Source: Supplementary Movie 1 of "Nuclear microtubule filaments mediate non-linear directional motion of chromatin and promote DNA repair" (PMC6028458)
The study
The authors work with budding yeast. They damage DNA with drugs or with a single inducible double-strand break, image microtubules and damaged DNA in living cells, and test what microtubules, motor proteins and repair factors do in the mobility and repair of damaged DNA.

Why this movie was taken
To view microtubules and sites of DNA repair together in live cells. Wild-type cells were treated with the DNA-damaging agent MMS (0.03%, 1 h before imaging) and filmed by super-resolution structured illumination microscopy. They express Tub1-GFP (alpha-tubulin, marks microtubules), Rad52-YFP (marks repair sites on damaged DNA) and Nop1-CFP (marks the nucleolus). In the frames the nucleolus appears blue and microtubules green; Rad52-YFP seems to share the green channel, though the colour key is not stated. One field with three cells, no separate panels. The authors use the top cell as a control; its green spot is the microtubule-organizing center (MTOC). The printed clock runs from 0 to about 10 min 26 s. Scale bar 5 µm.

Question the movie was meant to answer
Where are the microtubule and Rad52 signals in each cell, and how does each behave over time relative to the other and to the nucleolus?

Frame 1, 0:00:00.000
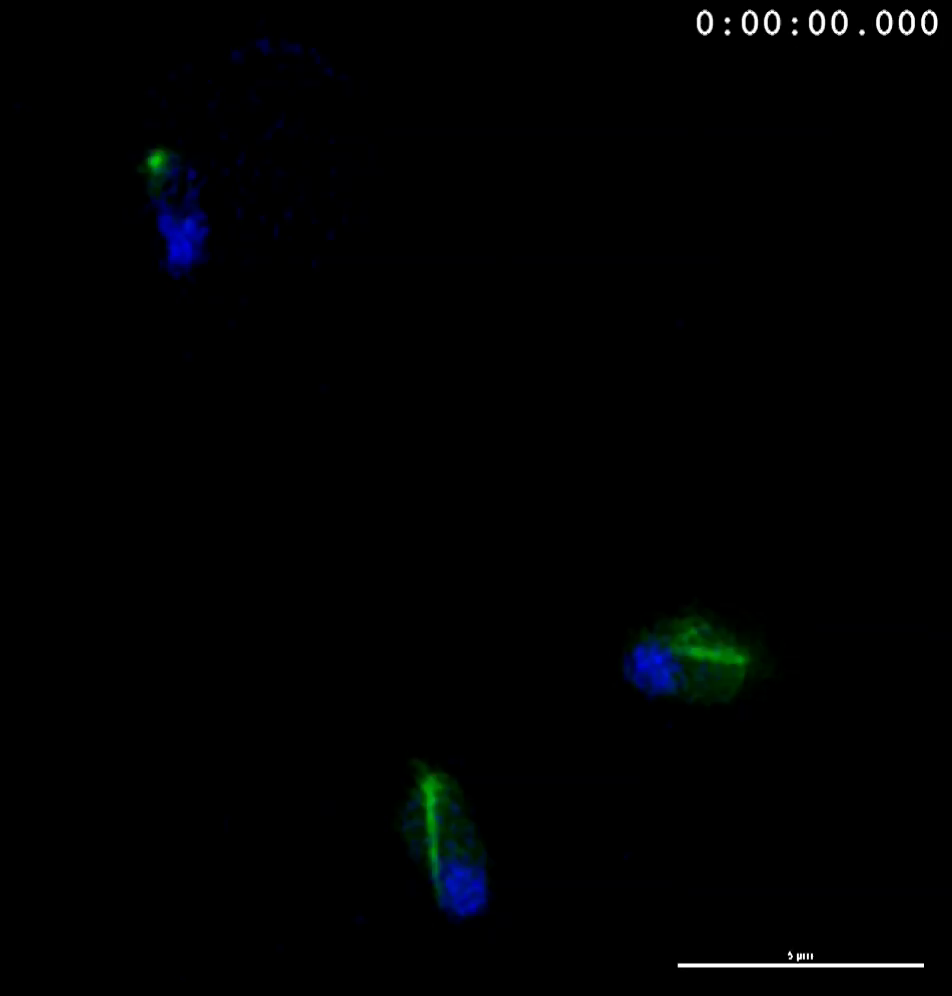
Budding yeast keeps its nuclear envelope closed throughout the cell cycle, and its microtubules grow from the MTOC (spindle pole body) embedded in that envelope. Nuclear microtubules normally hold centromeres near the MTOC or build the spindle, while the nucleolus occupies the opposite side of the nucleus. MMS alkylates DNA and stalls replication forks, and in other work Rad52 gathers into bright foci where recombination repairs the damage. The movie asks whether such foci and microtubules meet.

An hour into MMS, the three cells differ. The control cell's tubulin is confined to its MTOC, about 1.6 µm from the Nop1-marked nucleolus, with no long microtubule. The other two each hold a straight tubulin filament across a hazy nuclear area, about 1.4 µm long in the right-hand cell and 2.5 µm in the lower one. The shorter filament ends near the nucleolus; the longer runs alongside it. In other work, MMS-treated cells with one large Rad52 focus form a single long DNA damage-inducible intranuclear microtubule filament, or DIM, that grows from the MTOC (PMC7000754), so these are most likely DIMs. One frame alone could not exclude a short spindle in a checkpoint-arrested cell.

The haze is probably unbound nuclear Rad52 plus free tubulin. No distinct Rad52 focus stands out, although a brighter patch beside the right-hand cell's filament is a candidate; the apparently shared channel prevents certainty.

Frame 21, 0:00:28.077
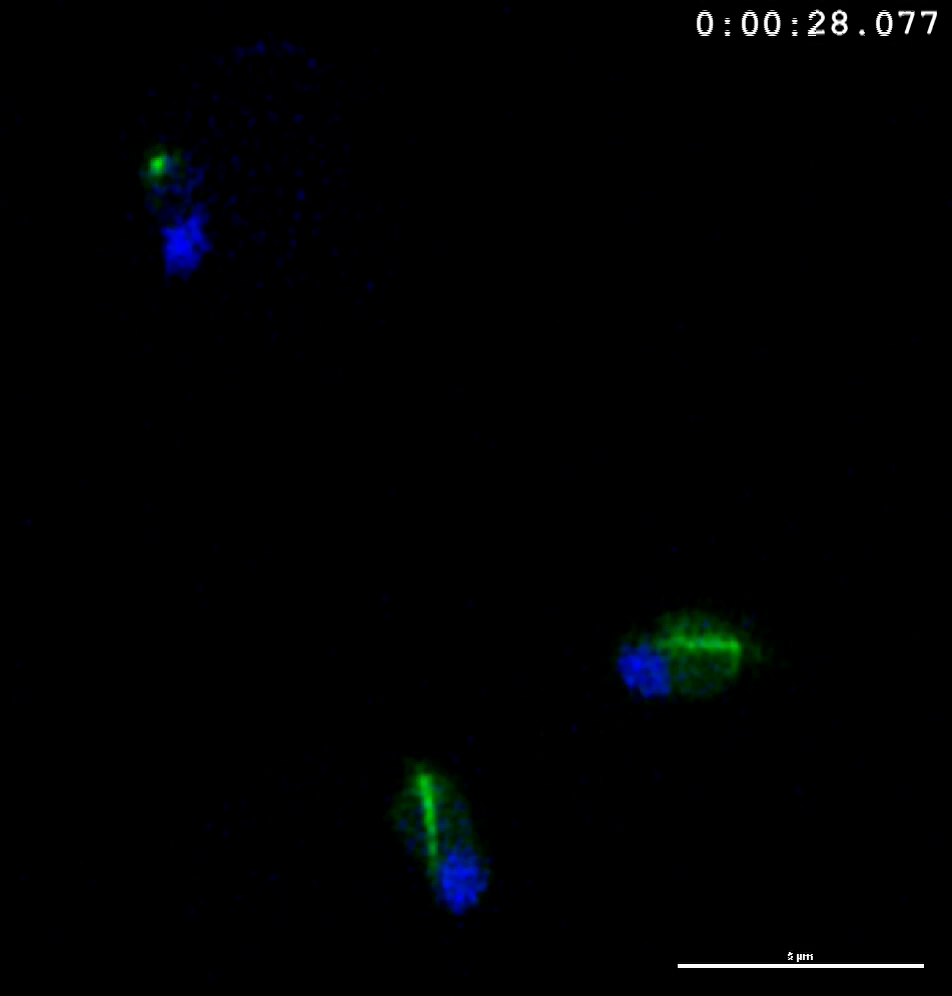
A likely Rad52 repair focus comes into view in the right-hand cell, beside its microtubule filament but not on it. A compact spot, brighter than the tubulin, is present by 7 s, stays roughly 0.5 µm off the filament through 21 s, and is gone at 28 s. In other work Rad52 foci last for minutes, so the damaged site more likely moved through the imaged plane than assembled and dissolved. A tubulin aggregate or microtubule seen end-on remains possible. The lower cell shows a fainter spot beside its filament only at 7 s, too brief to interpret.

The right-hand filament swings slightly, so it is not rigidly fixed in the nucleus. The lower filament shortens by roughly 0.4 µm: its free end withdraws from alongside the nucleolus to the nucleolus's near edge, still touching it, while its opposite end holds its place. This fits a microtubule anchored at one MTOC and shrinking at its free end, but tilting out of focus would look similar. In both damaged cells faint fibres, probably cytoplasmic microtubules, project outward from the end far from the nucleolus (clearest at 7 s), which marks that end as the likely MTOC. The control MTOC stays put without growing a filament.

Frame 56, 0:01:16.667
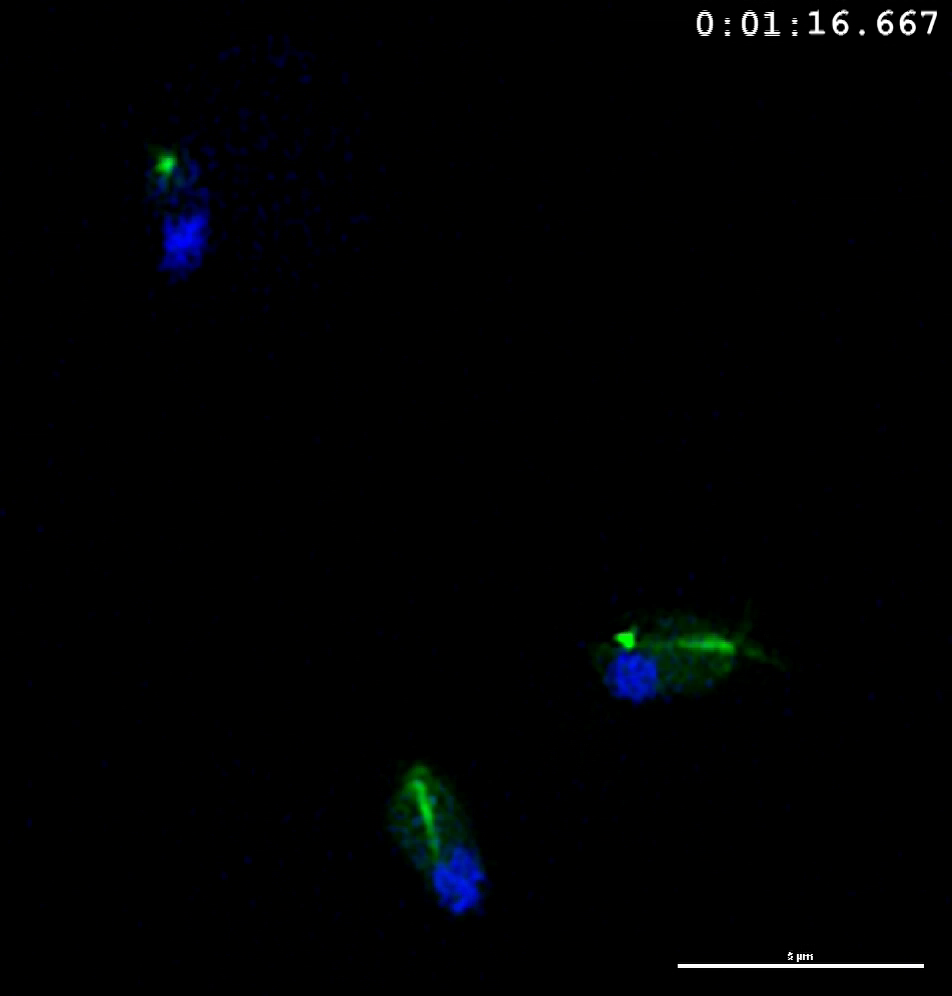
The right-hand cell's probable Rad52 focus travels along the nuclear rim to the nucleolus. It reappears beside the filament by 35 s, supporting movement through focus rather than disassembly, then fades and returns as a compact spot at 63 s. It covers the next 0.9 µm in two steps, about 0.6 µm by 70 s, when it is already brighter and near the nucleolus, and a further 0.35 µm by 77 s. At 70 s it lies about 0.35 µm to the side of the filament's line and only reaches that line at 77 s. A faint tubulin strand extends from the brighter 1.1 µm segment toward the nucleolus in both frames.

The first step is large for ordinary chromatin wandering in yeast and the nucleolus barely moved. But because the focus was beside the strand rather than at its tip, the microtubule is not seen carrying it; diffusion along the envelope remains possible. The brightening could be refocusing or more Rad52.

The probably cytoplasmic microtubules beyond the filament's opposite end, faint earlier, are now longer and diverge, supporting an MTOC there. A short spindle plus a protruding microtubule is not excluded.

The lower filament pivots slightly. From 35 s a brighter bead sits on it, about 0.7 µm from the MTOC end, and hardly shifts through 77 s. This could be overlapping microtubules or a Rad52 focus that the shared channel cannot separate. The control MTOC still grows no long microtubule.

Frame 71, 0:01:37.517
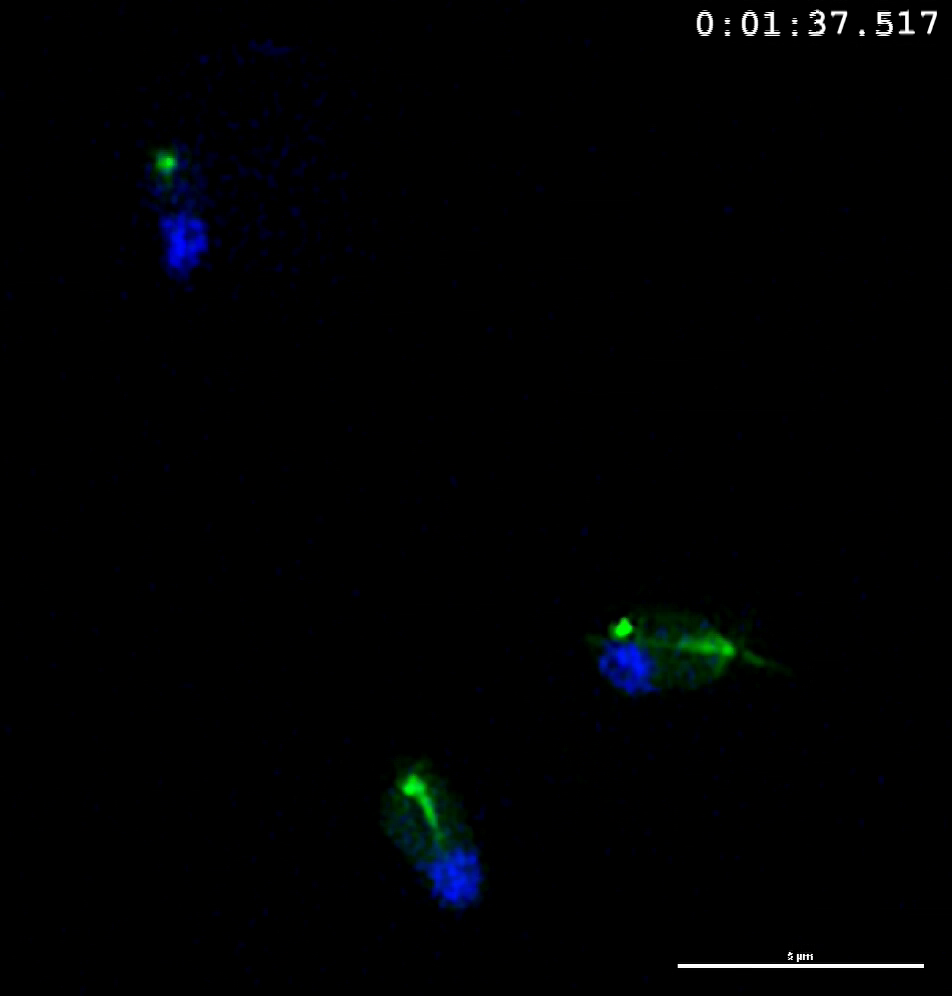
The probable Rad52 focus in the right-hand cell now stays with the nucleolus rather than making another long step. It sits beside it at 77 and 84 s, is missing at 91 s, and returns at 98 s about 0.2 µm away. The nucleolus shifts by a similar amount in the same direction, so this small move is probably nuclear motion carrying both. Reappearance at nearly the same site again favours leaving focus over disassembly.

The faint microtubule strand still reaches the nucleolar side, but now seems to pass about 0.3 µm from the focus. This weakens my suggestion that its tip holds the focus, though contact outside the plane is possible. The likely MTOC end keeps an outward, probably cytoplasmic, microtubule.

In the lower cell, the filament end far from the nucleolus looks hooked at 91 s and carries a bright spot at 98 s. This could be a Rad52 focus arriving near the MTOC or the MTOC itself coming into focus; its persistence will help decide. The control MTOC is unchanged.

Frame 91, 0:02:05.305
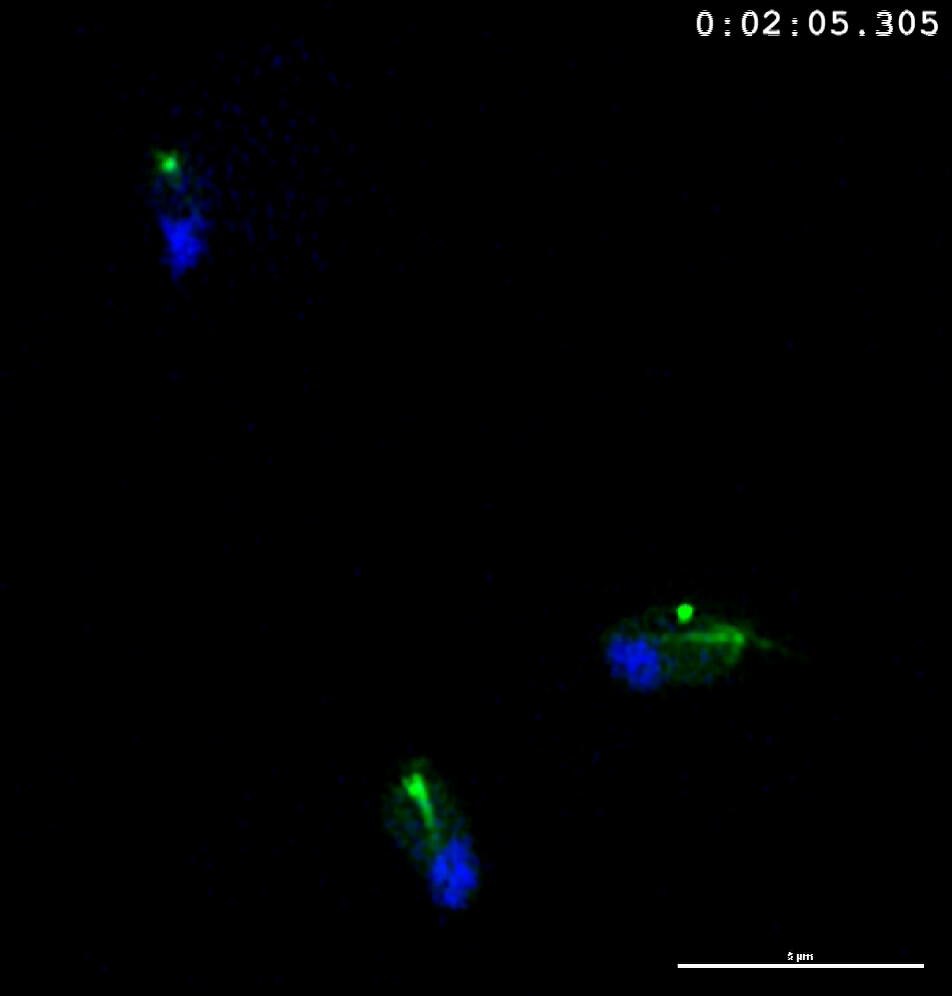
The probable Rad52 focus in the right-hand cell has left the nucleolus, so its stay there was a pause rather than stable attachment. By 104 s it moves about 0.6 µm onto the nucleolus-facing end of the microtubule filament. It is missing at 111 s, then by 118 s lies near the nuclear edge, about 0.8 µm away and roughly 0.5 µm off the filament, where it remains at 125 s. The nucleolus barely shifts, so nuclear rotation alone cannot explain this.

The overlap at 104 s revives the idea of brief contact with a microtubule, followed by release or a sideways push. It could also be a crossing at another depth, and at 111 s the filament itself blurs, so focus probably changed. Cytoplasmic microtubules still radiate from the opposite end, supporting an MTOC there.

In the lower cell, the bright spot stays at the filament's far end, which favours an MTOC over a passing Rad52 focus. The control MTOC is unchanged.

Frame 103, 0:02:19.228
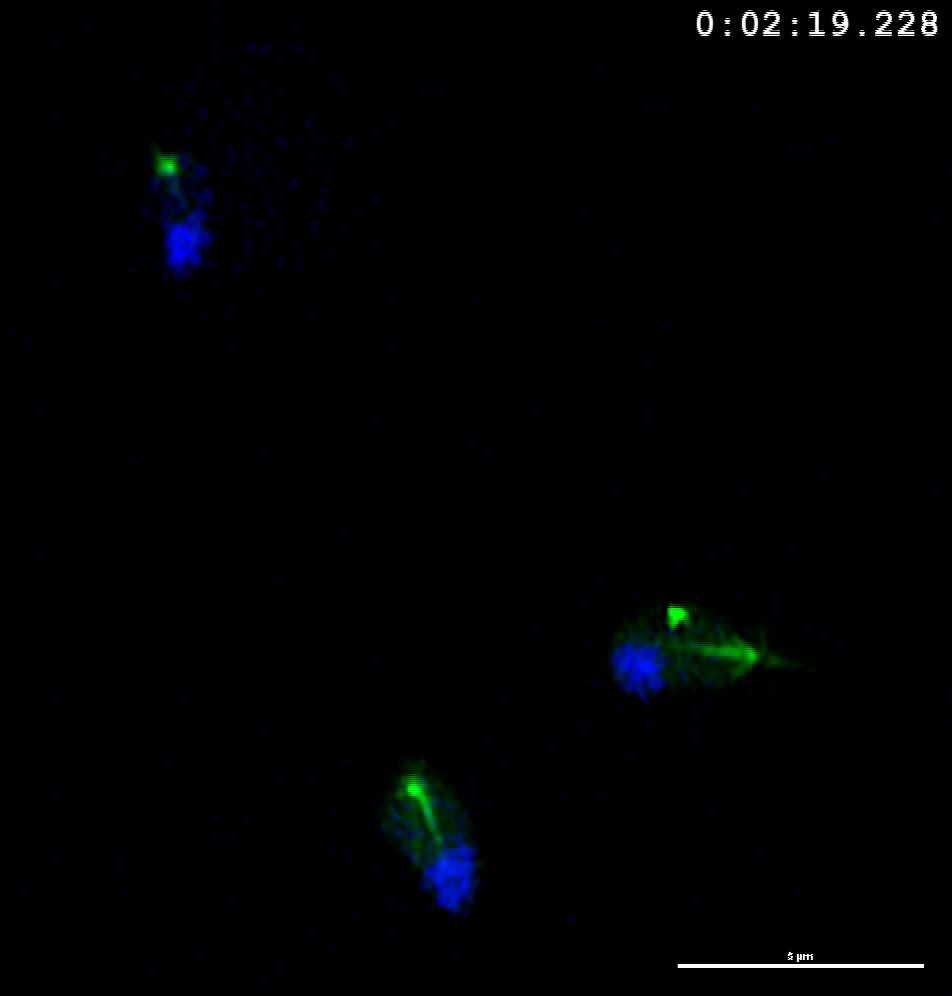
The right-hand cell's microtubule filament swings without taking the probable Rad52 focus with it, so the two are probably not firmly linked now. Between 125 and 132 s the likely MTOC end shifts, ending about 0.5 µm from its old position at 139 s, while the nucleolar end moves much less. The focus stays near the nuclear edge, drifting only about 0.2 µm toward the nucleolus, in the range expected of local chromatin motion. Its lobed outline at 139 s could be movement during acquisition rather than a splitting repair site.

The outward microtubule still leaves the MTOC, and the nuclear haze now tapers to a point there. Cytoplasmic microtubules may be pulling on the MTOC, as dynein and Kar9-linked myosin do in other work on nuclear positioning; a tilt of the nucleus could look similar.

The lower cell keeps its bright MTOC-like spot and filament reaching toward the nucleolus. In the control, a faint tubulin strand, roughly 0.8 µm long, may now run from the MTOC toward the nucleolus; if it persists, that nucleus is not microtubule-free.

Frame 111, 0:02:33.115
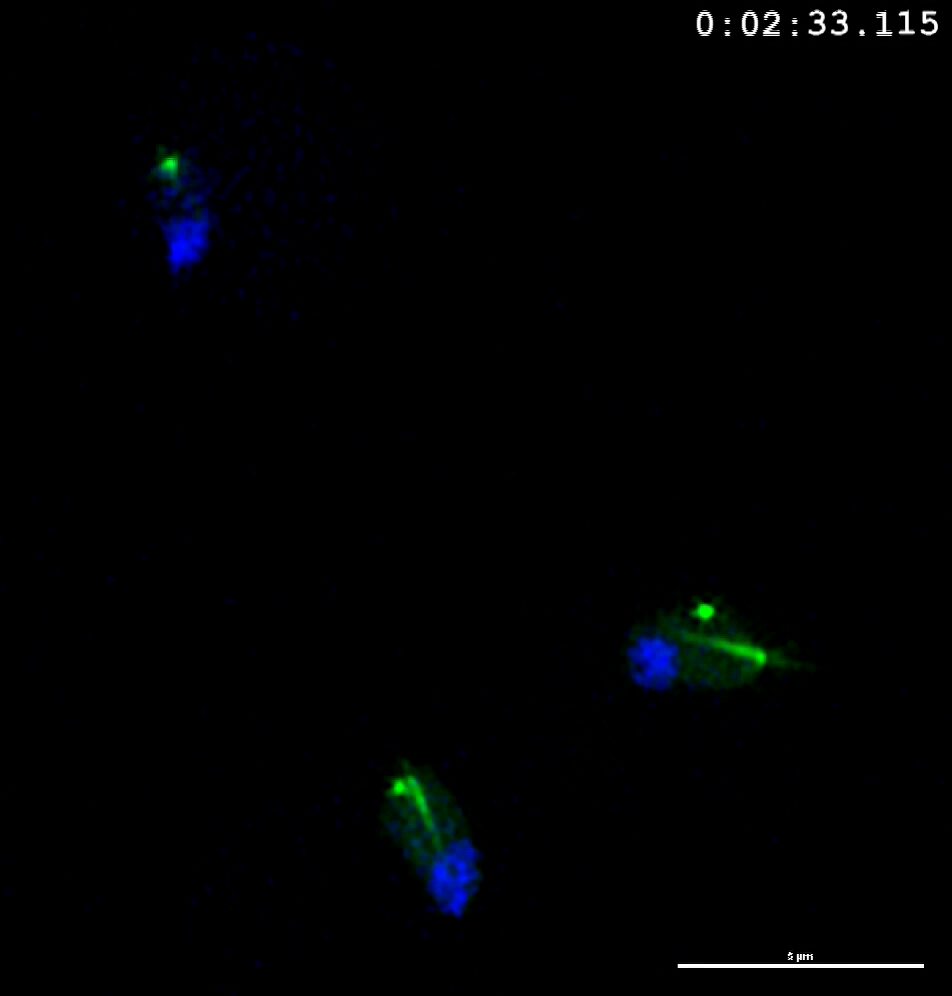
The lower cell's bright spot separates from its microtubule filament, weakening my reading of it as the MTOC. At 139 s it capped the filament end far from the nucleolus; by 153 s it lies about 0.3 µm to the side, and the filament runs straight past it. This could be a Rad52 focus leaving the microtubule after contact, or an MTOC joined to a bent microtubule, as the earlier hook suggested.

In the right-hand cell, the probable Rad52 focus moves about 0.6 µm toward the MTOC side, mostly by 146 s. The nucleolus shifts about 0.3 µm the same way and the MTOC end about 0.2 µm, so nuclear motion probably explains around half; the rest could be local chromatin movement. The filament pivots toward the focus's side of the nucleus, but they remain roughly 0.5 µm apart, so no direct pull is visible.

The control's faint strand does not persist, leaving tubulin essentially confined to its steady MTOC.

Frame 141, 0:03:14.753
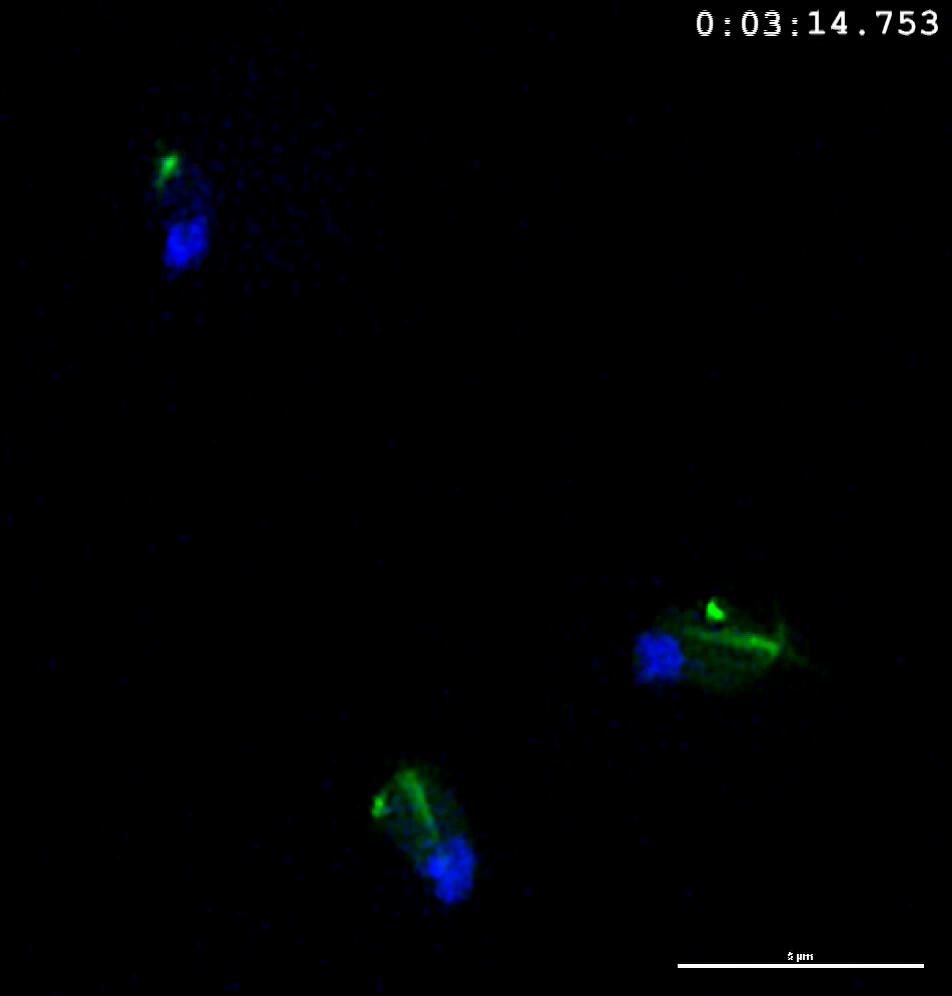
In the lower cell, a probable Rad52 focus rejoins the microtubule and then leaves it. The bright spot caps the filament end far from the nucleolus from 160 to 174 s, separates by 181 s, and by 195 s lies at the nuclear edge, about 0.8 µm from that end. The filament end holds its place throughout, so I now withdraw my MTOC reading of this spot; the MTOC more likely sits where the filament ends. Repeated contact could mean transient capture and release, but overlap at different depths is possible. The spot's stretched, dimmer form late on may reflect movement or defocus.

In the right-hand cell, the focus fades to a diffuse patch at 167–174 s and returns nearby, again favouring defocus over disassembly. It ends only about 0.2 µm away, still 0.5 µm off the filament; the nucleolus shifts similarly, suggesting whole-nucleus motion. Its MTOC end moves about 0.35 µm and now has two diverging, probably cytoplasmic microtubules.

The control MTOC stays put, with only a short tubulin stub at the end.

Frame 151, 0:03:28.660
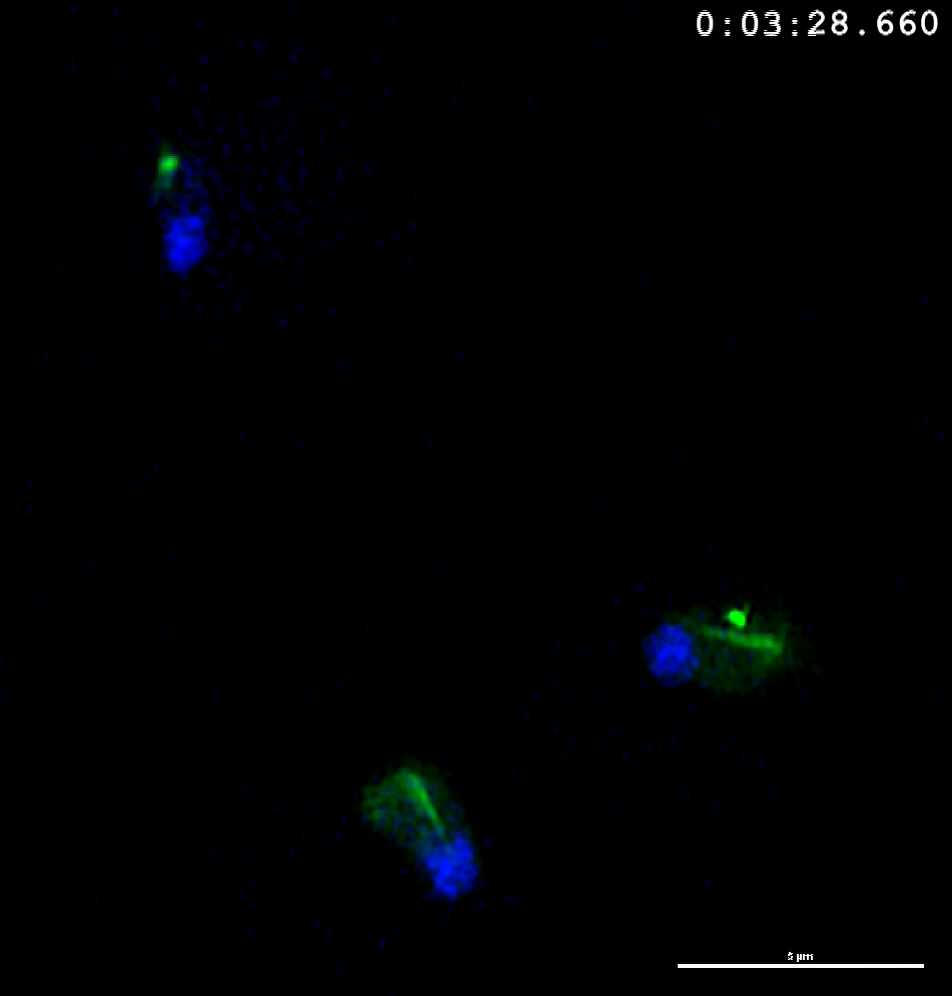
The lower cell's probable Rad52 focus stays away from the microtubule and then drops out of view. At 202 s it is again compact and bright, roughly 0.85 µm from the filament's fixed end, so its dim, stretched form at 195 s was probably motion or defocus rather than loss of Rad52. By 209 s only diffuse nuclear signal fills that region. Seven seconds is short for completing repair, so movement out of the imaged plane is likelier. The haze there suggests the focus lay inside a nuclear lobe, near the envelope. The filament persists without it, still reaching the nucleolus.

In the right-hand cell, the focus moves about 0.45 µm toward the MTOC side and nears the filament, to under 0.4 µm. The nucleolus shifts about 0.2 µm the same way, so nuclear motion may explain around half. No contact is visible. The outward, probably cytoplasmic microtubules fade by 209 s, through shrinkage or defocus.

The control MTOC is unchanged.

